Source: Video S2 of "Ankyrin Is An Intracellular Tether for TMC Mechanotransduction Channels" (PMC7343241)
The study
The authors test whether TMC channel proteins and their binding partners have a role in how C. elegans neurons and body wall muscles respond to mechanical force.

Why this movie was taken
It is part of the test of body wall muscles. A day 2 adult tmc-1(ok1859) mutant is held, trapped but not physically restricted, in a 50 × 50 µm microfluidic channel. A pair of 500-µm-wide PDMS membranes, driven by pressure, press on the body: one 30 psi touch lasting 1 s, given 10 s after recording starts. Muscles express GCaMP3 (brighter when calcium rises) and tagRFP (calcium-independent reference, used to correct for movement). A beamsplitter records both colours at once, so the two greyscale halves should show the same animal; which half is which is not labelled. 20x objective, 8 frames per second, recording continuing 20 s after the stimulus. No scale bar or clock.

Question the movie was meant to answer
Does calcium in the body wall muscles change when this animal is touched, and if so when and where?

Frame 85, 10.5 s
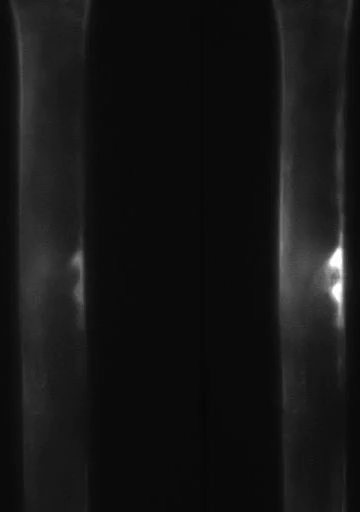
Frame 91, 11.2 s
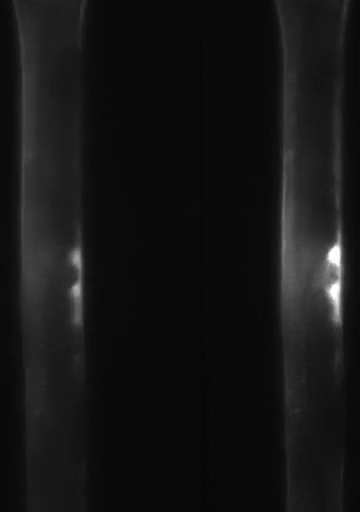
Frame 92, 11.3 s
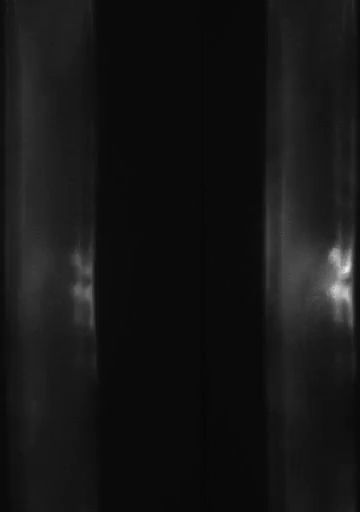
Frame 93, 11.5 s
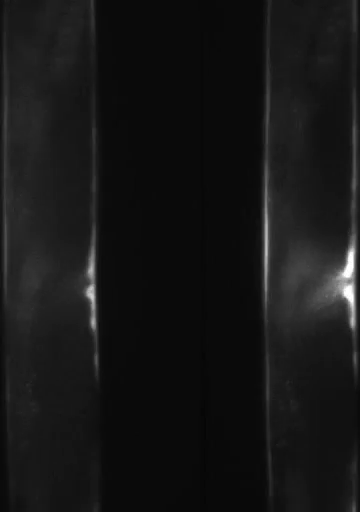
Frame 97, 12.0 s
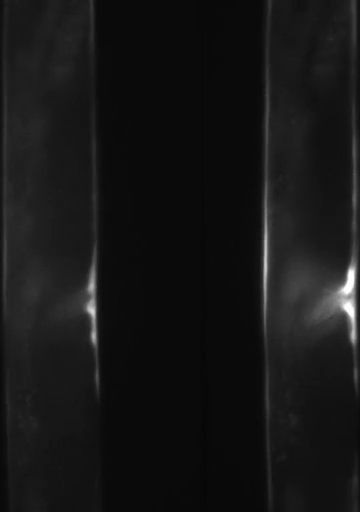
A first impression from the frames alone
The press deforms nearly the whole visible body, but the calcium rise is confined to muscle near the vulva and occurs on both flanks. Seen: the flanks move inward along almost the whole field. At 11.5 s, with shape restored, the probable GCaMP3 half is brighter than at 10.2 s in both vulval groups, in ventral muscle on both sides of the vulva and in the dorsal strip opposite it. The long dorsal strip farther along does not rise, and tagRFP is nearly unchanged. Inference: indentation alone does not set the response. Local muscle excitability, local strain around the vulval opening, or a circuit centred on the vulva could set it. Joint dorsal and ventral rise is unlike the reciprocal trading in the rest of the recording. One trial cannot exclude a coincident spontaneous bout.

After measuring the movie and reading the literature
Touched mutant worm: vulval muscles light up anyway
In one film of a worm lacking the touch-channel protein TMC-1, a squeeze is followed at once by a calcium rise in the egg-laying muscles and in nearby muscle on both sides, but muscle farther away that was quiet beforehand rises too and the one wild-type film shows no focus at the vulva, so a special role for the vulva is not supported and one press cannot prove the squeeze was the cause.

What cannot be settled comes first: this is one mutant and one press, with no sham or repeat. The cause of what follows is untested.

The first reader saw a squeeze that deforms nearly the whole visible worm yet raises calcium only near the vulva, on both flanks. Half of that holds. Body width falls 21-33% at every level. With shape restored, 14 of 14 segments within 60 px of the vulva are brighter relative to tagRFP, by 0.88 log units on the ventral side and 0.28 on the dorsal. The climb is visible while the body is still held, so release or refocusing does not explain it. Dorsal muscle toward the top of the field is flat or lower.

Confinement fails. Twenty-five of 52 more distant segments also rise. Sorting by pre-press calcium explains this better than distance: 34 of 34 quiet segments rise, including 20 of 20 far from the vulva, while 5 of 32 already active ones do. In the wild-type movie 42 of 50 far segments rise and there is no vulval focus. Uniform squeeze with uneven response does agree with the reader that indentation alone does not set the pattern.

Several results count against a strong reading. In wild type, dependence on baseline is no greater than press-free windows give (59 of 182 match its correlation), and regression to the mean supplies part of it in the mutant. One of 10 non-overlapping press-free windows in the mutant shows a joint rise reaching the dorsal value, although 0 of 184 match both flanks. A coincident motor switch keeps about 30%.

The paper cites this movie as showing no response. Its example boxes leave a gap at the vulva and take the whole opposite side. With similar boxes, pooled, this animal scores -0.005, which is ventral +0.18 offset by dorsal -0.08, with the omitted vulva at +0.34; wild type scores +0.42. An unweighted mean of the boxes gives +0.10, and the authors' way of combining them is not stated. The genotype difference is untouched: leaving out vulval muscle is reasonable in a study of body wall muscle. Figs S1 and S3 add TMC-1 expression in vulval muscle and muscle strength, no spatial map.

Stretch-sensitive vulval muscle and motor input shared with ventral muscle are in print. What is left as new is small: a possible touch response without TMC-1 in one animal, not found in print in ten title-and-abstract searches. Flank-by-flank reanalysis of the existing recordings would decide it.

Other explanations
1. Coincident or press-reset motor switch or bout. About 30%. For: a vulval bout occurs at 2-4 s; the response runs into a 12-s plateau; part of the dorsal-anterior strip was already rising in the second before the press; one of 10 independent shams has a comparable joint rise. Against: onset falls within the 1-s press; 0 of 184 shams match both flanks.

2. Vulva-centred response (muscle excitability or egg-laying circuit). About 20%. For: largest change is there; vulval muscles are reported among the first to respond to acute injection (Medrano and Collins 2023, cited in PMC12633729). Against: 20 of 20 low far segments rise; no focus in wild type. The vulval cells also had the lowest baseline and widest range, so size alone does not favour this.

3. Strain concentrated at the vulva. About 5%. Width loss is uniform and does not predict ventral change (rho -0.02); dorsal +0.47; wild type +0.02 and -0.52. Fine strain at the slit and motion out of plane are unmeasured.

4. Compression or focus artefact. About 5%. Explains the step at frame 85, not the climb at constant shape nor persistence with stable tagRFP.

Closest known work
Nearest opened: PMC5142809 (passages). Vulval muscle calcium is phased with body bends, vm1 shares VB6/VA7 input with ventral muscle, and stretch by eggs is proposed to raise its excitability. Same: ventral and vulval muscle active together. Left as new here: rise after an external press, with dorsal co-rise, in a tmc-1 animal.

PMC7343241 (source, opened): same movie; reports no tmc-1 response; no spatial account, vulva outside the example boxes.

PMC12633729 (passages): cites Medrano and Collins 2023 that acute injection activates the egg-laying circuit, vulval muscles among the first. Internal stretch, not a press. The 2023 paper did not come up in search and was not read.

PMC8369342 (passages): tmc-1 mutants lack harsh-touch inhibition of egg laying; cites Yue 2018 for a TMC-1 leak channel in vulval muscle and HSN. Egg counts and ALA calcium only.

PMC5575793 (passages): the device; muscle GFP only to measure displacement.

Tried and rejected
Strain as cause: uniform and a poor predictor. Distance from the vulva as organiser: 20 of 20 quiet far segments rise, and distance reverses sign in wild type. Baseline dependence as a general rule: not exceptional against wild-type shams, so narrowed to this animal. Fixed ROIs during the press: the flanks leave them; replaced by edge-following bands. Step at frame 85 rejected as calcium evidence. One jitter script returned nothing; rerun in lighter form.

